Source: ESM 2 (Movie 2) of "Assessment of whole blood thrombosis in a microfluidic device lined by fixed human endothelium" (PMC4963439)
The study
The authors line microfluidic channels (400 µm wide, 100 µm high) with human umbilical vein endothelial cells, fix the cells with formaldehyde, store the devices cold, and then pull human whole blood through them to test how platelets behave on the fixed surface.

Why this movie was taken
It compares fixed ("chemopreserved") endothelium given different doses of the inflammatory cytokine TNF-α before fixation. Three stacked panels: 100 ng/ml (top), 5 ng/ml (middle), 0 ng/ml (bottom). White signal is platelets labelled with a fluorescent anti-CD41 antibody; the endothelial cells are not labelled. Citrated blood, with calcium and magnesium added back to restore clotting, flows at an arterial shear rate of 750 per second. Widefield fluorescence, 20×; the methods give one stitched panorama every 30 s and about 15 min of flow, but the movie has no clock, so its exact timing is uncertain. The flow direction is not marked. Scale bar 100 µm.

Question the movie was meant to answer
Do platelets from flowing blood adhere to the fixed endothelium, in what pattern, and does this depend on the TNF-α dose?

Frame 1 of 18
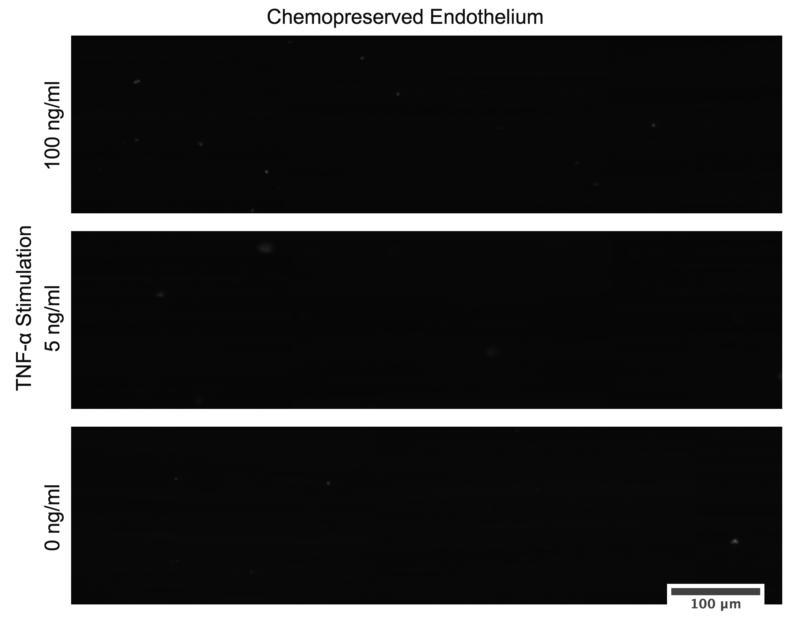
The system is blood meeting the wall of a vessel. Living endothelium keeps platelets from sticking by releasing nitric oxide and prostacyclin, breaking down ADP with surface CD39 and restraining thrombin through thrombomodulin. TNF-α is known to shift it toward thrombosis, with more surface tissue factor and P-selectin and less thrombomodulin [PMC3580536]. Formaldehyde stops secretion and new synthesis, so these cells can act only through surface molecules that stay functional after cross-linking. At 750 per second, platelets can begin to tether to von Willebrand factor (VWF) through GPIbα, but at 600–900 per second aggregation is thought to depend mainly on the integrin αIIbβ3 [PMC6763557]. Anti-CD41 binds the αIIb subunit on resting and activated platelets alike, so signal reports where platelets are, not whether they are activated. The experiment asks whether the TNF-α dose leaves a lasting imprint on this surface.

For now, all three endothelia are almost free of platelets. Each carries only a few scattered specks a few micrometres across, the size of single platelets or tiny clusters; the blurred ones at 5 ng/ml, about 10 µm wide, are probably a little out of focus. The 100 ng/ml surface has slightly more, but too few to show a dose effect, and one frame cannot separate attached platelets from passing ones. No aggregates have formed.

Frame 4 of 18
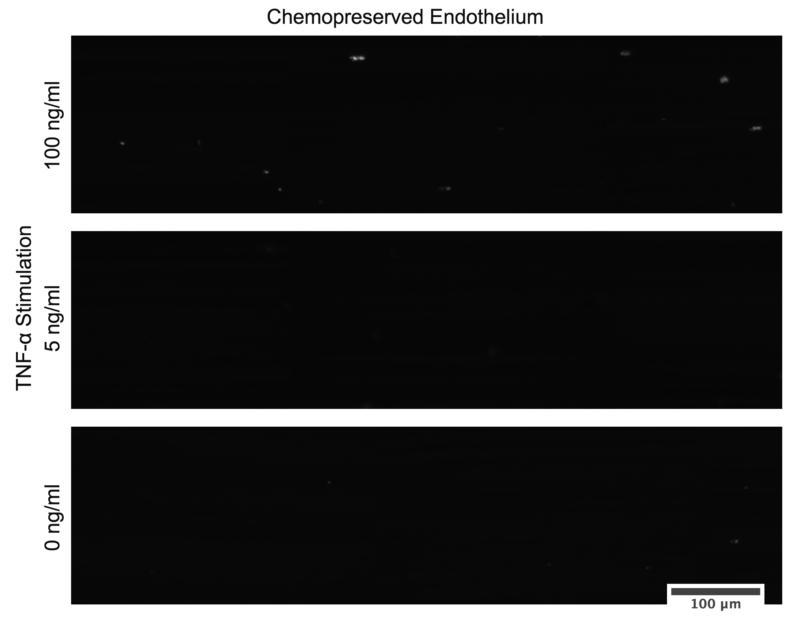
Platelets are starting to hold on to the 100 ng/ml endothelium, and at a few sites they are building small clusters. One speck from the first frame has stayed in place and brightened into an elongated cluster about 15 µm long, too large for a single platelet. Another small deposit has also grown where it sits, and a few single specks have persisted, so these are attached rather than passing. Growth on a fixed platelet suggests that it captures others, probably through VWF or fibrinogen bridging αIIbβ3, with released ADP and thromboxane helping.

Attachment is still fragile. One early deposit brightened and then vanished, and another cluster was present for only one frame. Both probably detached, though the second could have been drifting past.

The 5 and 0 ng/ml surfaces have gained nothing lasting: faint signals fade or reappear at the same spots without growing. This hints at an effect of the high dose, but with so few sites, local variation between channels could also explain it.

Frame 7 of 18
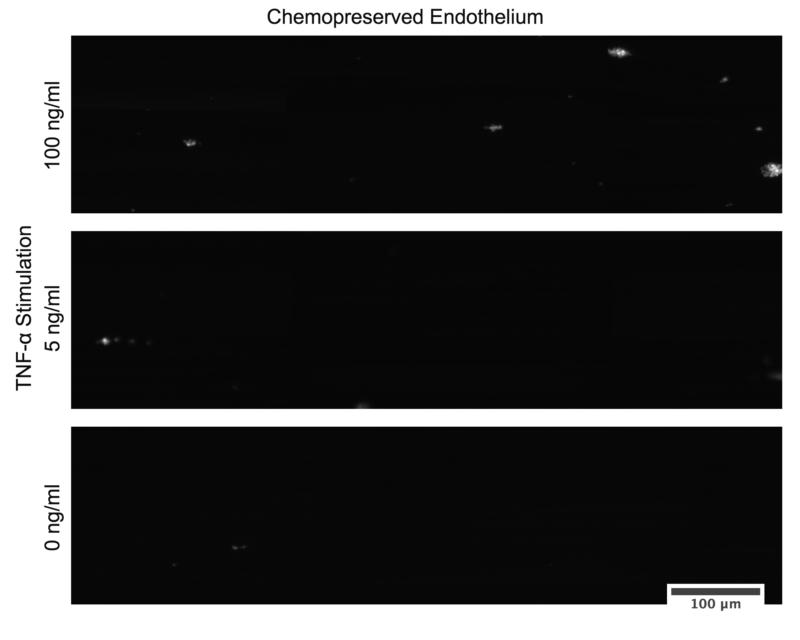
On the 100 ng/ml endothelium, platelet aggregates now grow, break away and regrow. The 15 µm cluster from the last note enlarged, then vanished within one frame interval. A single speck elsewhere became a large cluster and was likewise lost. Two other sites lost their deposits and now carry platelets again at the same spots, which suggests durable adhesive patches, such as retained VWF or platelet remnants. Two survivors have reached about 25 µm, one cut off by the field edge. Several clusters have extended from their founding speck toward the same side along the channel, probably downstream. Drag rises as an aggregate enlarges, so weak bonds to the wall or between platelets probably fail and shed emboli.

At 5 ng/ml, two blurred deposits have brightened steadily over these three frames, so a little capture has begun there too, though a third brightened and disappeared. The new bright spot and its row of specks, like the faint pair at 0 ng/ml, appear only now, so attachment is unproven. The high-dose difference is stronger, but still one field per dose.

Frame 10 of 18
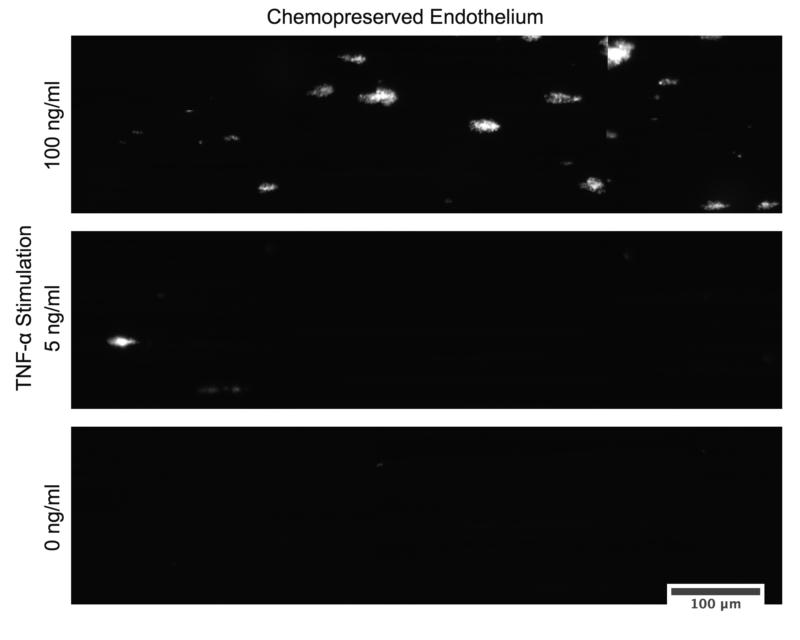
On the 100 ng/ml endothelium, platelet capture now outpaces loss. Shedding came first: the edge aggregate, about 25 µm long, and several smaller ones vanished within one frame interval. Growth then dominated, leaving about 15–18 deposits, the largest about 40 µm long. Two clusters shrank to specks and regrew, and one of them sits exactly where the first 15 µm cluster formed and was lost. This site has therefore rebuilt its aggregate twice, which supports the durable-patch idea; an anchored remnant or an adhesive spot on the endothelium could reseed it. Several aggregates kept one end almost fixed while lengthening toward the same side, probably downstream, where slower flow behind the clump favours capture. Faster growth in many separate aggregates at once fits shared feedback through ADP, thromboxane and perhaps thrombin, since calcium was restored; none is measured here. A stitching seam cuts the brightest aggregate, so its straight edge is not real.

At 5 ng/ml, the first bright spot gave way to a neighbour that persisted and grew to about 30 µm, proving attachment, and a separate faint row of deposits about 45 µm long has appeared nearby. Two older blurred deposits brightened further and then disappeared. At 0 ng/ml, the faint pair was transient and nothing has accumulated. Thrombus burden now ranks with dose, though 5 ng/ml rests mainly on one aggregate.

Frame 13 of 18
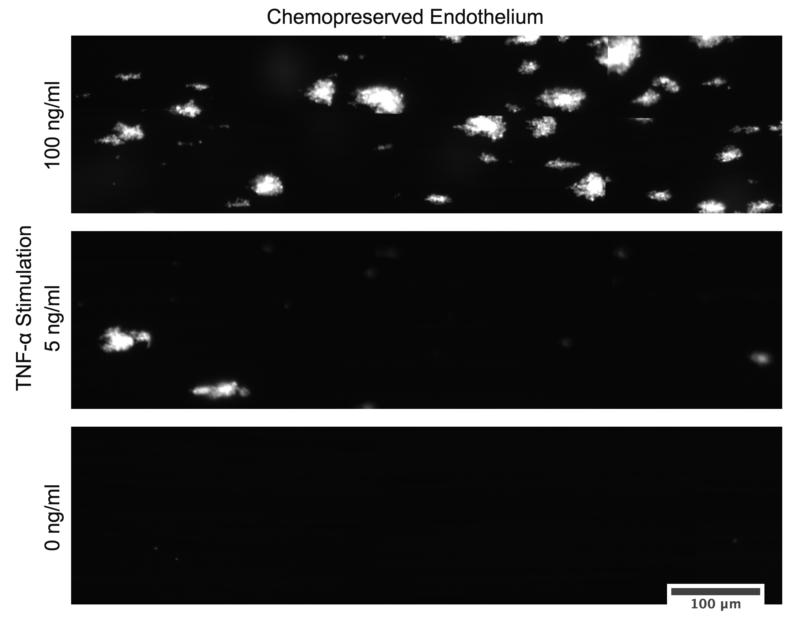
On the 100 ng/ml endothelium, aggregates are now consolidating instead of cycling. Three deposits were lost early in the interval, among them the 30 µm cluster on the repeatedly rebuilt site, which broke away for the third time and is now being recolonized. No other sizeable deposit has been lost since, and sites have about doubled to roughly 35. Older aggregates thickened sideways as well as lengthened, the largest to about 55 µm, so my downstream-only picture was too narrow. Platelet-platelet bonds are probably strengthening through sustained αIIbβ3 activation, perhaps with fibrin, which is unlabelled here. Broad glows some 45 µm wide are also brightening at fixed spots; they are probably aggregates growing out of focus on the opposite wall. Flat edges on two aggregates are stitching artifacts.

At 5 ng/ml, the faint row seen in the last note filled in to one aggregate about 60 µm long, and the first aggregate gained an adjoining cluster, so this dose no longer rests on one site. These few aggregates match the largest at 100 ng/ml, suggesting that TNF-α mainly sets how many sites start, after which platelets recruit platelets. Shedding continues here: two other small deposits appeared and were lost. The blurred deposits, only about 10 µm wide, are probably slightly out of focus rather than on the far wall.

At 0 ng/ml, only isolated specks come and go, so fixation alone does not make this surface visibly thrombogenic.

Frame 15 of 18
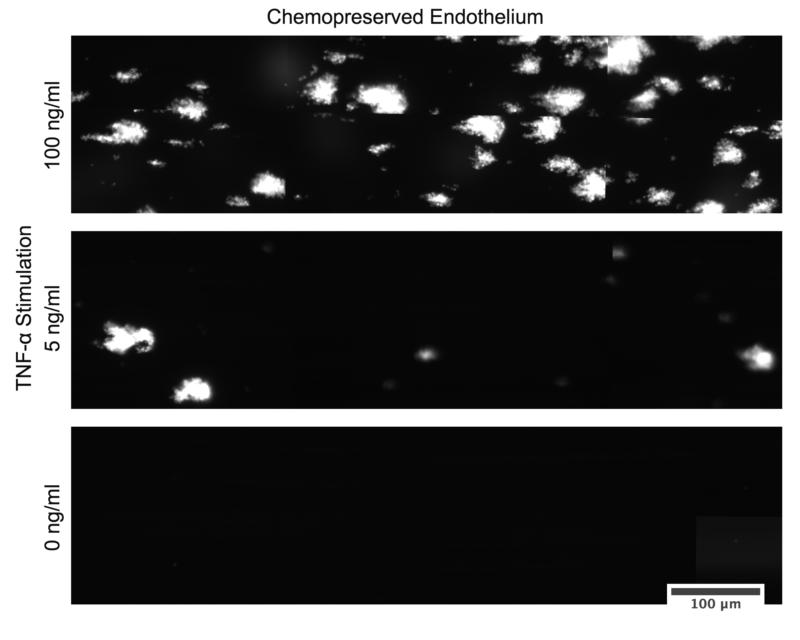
On the 100 ng/ml endothelium, platelets keep adding to anchored aggregates and still found new ones between them. Every sizeable established aggregate has persisted, many small deposits have thickened, and neighbours are beginning to touch. The site that lost its cluster three times again carries an aggregate. With little visible shedding, this supports stronger platelet-platelet bonds, though the fixed surface still captures new platelets. Straight edges are stitching seams, so the largest aggregate's size is unreliable.

At 5 ng/ml, attachment is less secure. The 60 µm aggregate first thickened; within the next frame interval most of its body vanished from its old site, leaving a compact mass centred about 30 µm away, overlapping its former thin end. The neighbouring aggregate stayed put, so a whole-field shift is unlikely. The displacement is toward the side on which the 100 ng/ml aggregates lengthened, so if flow runs that way in both channels, drag probably slid and compacted it; loss of the body with rapid regrowth of the remnant is the alternative. A blurred deposit near the field's end grew to about 35 µm and another appeared, while two others disappeared, one of them at a spot that had already lost its deposit once and regrown it. Capture and loss still alternate here.

At 0 ng/ml, still nothing accumulates; the faint rectangle is tile background, not platelets.

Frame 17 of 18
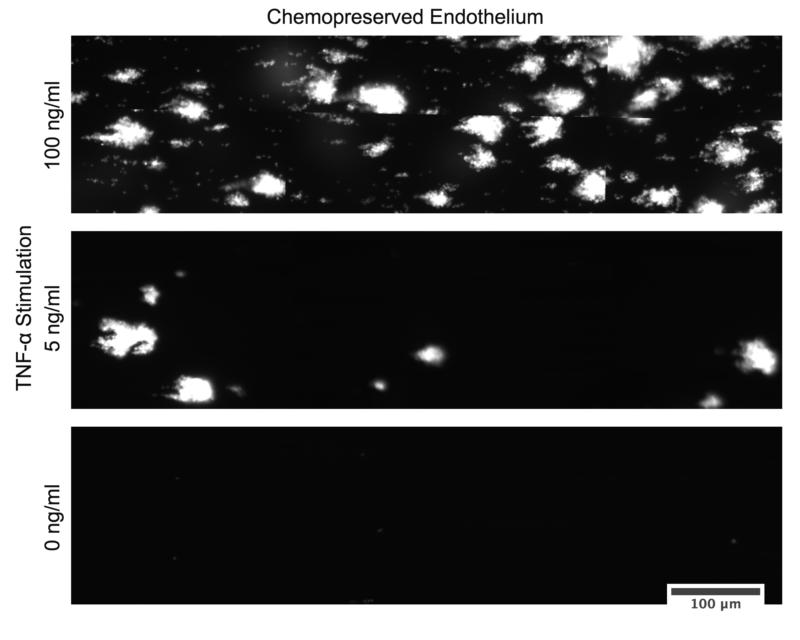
On the 100 ng/ml endothelium, platelets are now landing widely between the aggregates. Specks and short rows appeared first, and their number nearly doubled in the next frame, so many fine deposits now dot the surface. Some line up along the channel, while many are simply scattered. Over half of the earlier specks are still in place and some rows fill in, so those platelets are attached; the newest specks could still be moving. The aligned ones may reflect platelets held on flow-stretched VWF or fibrin strands, or fragments caught beside aggregates, but neither strand is labelled. Large aggregates persist and thicken only modestly.

At 5 ng/ml, the displaced mass has stayed put and grown, so it re-anchored. The aggregate near the field's end reached about 40 µm and a mid-field deposit about 30 µm. A new cluster enlarged beside the largest aggregate, at a spot that had earlier lost a small deposit, so reseeding of old sites is not confined to the high dose. Several blurred deposits brightened and then vanished, so shedding continues here.

At 0 ng/ml, a few faint specks recur without growing. Even if these are attached platelets, they do not recruit others, so the dose ranking holds within these single fields.

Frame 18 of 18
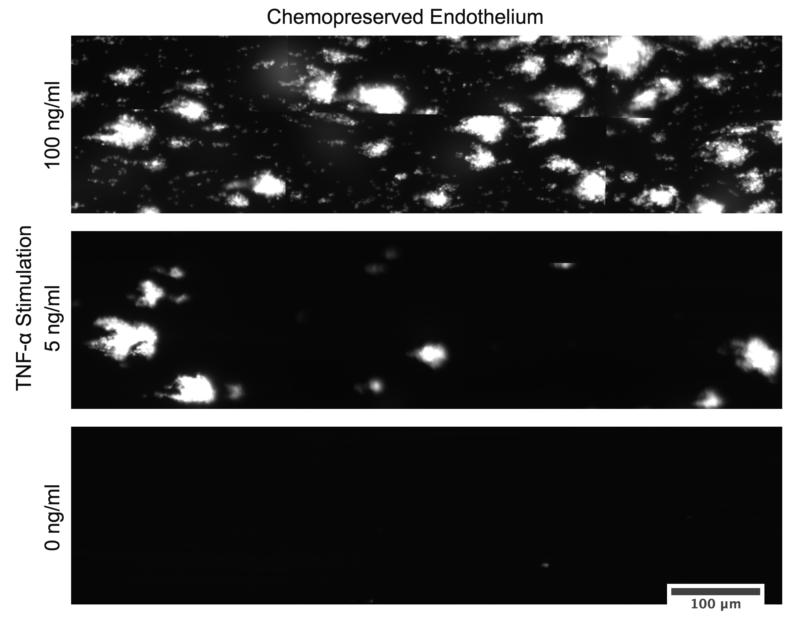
On the 100 ng/ml endothelium, platelets are still covering the surface between aggregates. About two-thirds of the specks seen in the last frame are still in place, and several rows have filled in, so those platelets are attached; more than half of the specks now visible are new, with only this frame as evidence. The large aggregates stay anchored and barely widen, although their saturated cores could hide thickening.

At 5 ng/ml, the main aggregates all persist, and the area covered by bright deposits rises by about 30%, mostly at and beside existing aggregates. Platelets or fragments caught in flow disturbed by the aggregates, or local ADP and thromboxane, could explain this clustering. Faint blurred deposits farther away are too new to call attached.

At 0 ng/ml, most of the previous specks are gone, including one that had lain at the same spot in several successive frames. Platelets can evidently hold on here for a while, but they neither grow into clusters nor stay.

Platelets therefore do adhere to fixed endothelium, with dense, widespread deposits at high dose, a few large aggregates at low dose, and almost none without TNF-α. The cytokine's imprint appears to survive fixation. Retained tissue factor, generating thrombin locally, is a plausible carrier. Extra surface VWF is a weaker candidate, because fixed endothelium in a similar device showed equal VWF with and without TNF-α but gained ICAM-1 and E-selectin [PMC7911484]. Replicate channels and molecular blockade would be needed to establish this.

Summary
TNF-α treatment before fixation appears to leave an adhesive imprint on the endothelium, which flowing platelets detect and then amplify by recruiting one another. At 100 ng/ml, platelets held on as small clusters by frame 4. Between frames 4 and 11, aggregates grew, broke away and often regrew at the same sites, so bonds were still weak. After frame 11 no sizeable deposit was lost there, and by frame 13 about 35 deposits had stabilized. Through frame 15 they thickened and neighbours began to touch, and by frames 17–18 many fine deposits lay between them. At 5 ng/ml, a few sites founded aggregates, two of them large by frame 13, while other deposits were still being shed as late as frame 17; one large aggregate was displaced about 30 µm by frame 15, then re-anchored and grew. At 0 ng/ml, only faint specks appeared, some returning to the same spot, none growing. αIIbβ3 bridging, VWF tethering and ADP, thromboxane or thrombin feedback would explain this, but none was measured. At the stated 30 s per frame, 18 frames would span about 8.5 min, but the actual timing is unknown.

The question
Yes, platelets adhere to fixed endothelium when it was stimulated with TNF-α before fixation. They attach as discrete, anchored aggregates, joined at 100 ng/ml by late fine deposits. Burden rises with dose: by frame 18, bright deposits cover about 17% of the field at 100, about 4% at 5 and almost none at 0 ng/ml. Frame 1 shows similarly sparse starting surfaces; frame 7 hints at the high-dose difference; frames 13, 15 and 18 show the ranking. Persistence and growth in place demonstrate attachment. The movie answers adhesion and pattern clearly, but dose dependence only partly: it shows one field per dose, without replicates. Broad glows at 100 ng/ml probably come from aggregates on the opposite wall, out of focus, so coverage is approximate. A similar fixed-endothelium device also found minor platelet adhesion without TNF-α and significantly more with it [PMC7911484]. The movie does not identify the molecules responsible.

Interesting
1. At 100 ng/ml, one site built and lost a cluster three times (lost before frames 6, 9 and 11) and carried an aggregate again by frame 15; other sites, including some at 5 ng/ml, also regrew. Anchored platelet remnants or a sticky patch of endothelium could reseed growth. I am sure of the regrowth, unsure of the cause. Image VWF, tissue factor and platelets at higher speed, and block GPIbα–VWF binding.

2. Shedding of sizeable deposits stopped at 100 ng/ml after frame 11 but went on at 5 ng/ml to frame 17, and fine deposits then spread between the 100 ng/ml aggregates (frames 16–18), some in rows. Stronger local thrombin and fibrin at high dose could do both, or fragments may be resettling. About two-thirds of the specks at frame 17 were still there at frame 18, so many are attached. Label fibrin and VWF, inhibit thrombin, and rinse with platelet-free buffer.

3. The main 5 ng/ml aggregates rival many at 100 ng/ml in size despite far fewer sites (frames 13–18). TNF-α may mainly set how often aggregates start and hold, with platelet feedback driving growth. Confidence is low to moderate, given few sites and saturated signal. Track founding, loss and growth rates separately across replicate channels, with and without P2Y12 or αIIbβ3 blockade.

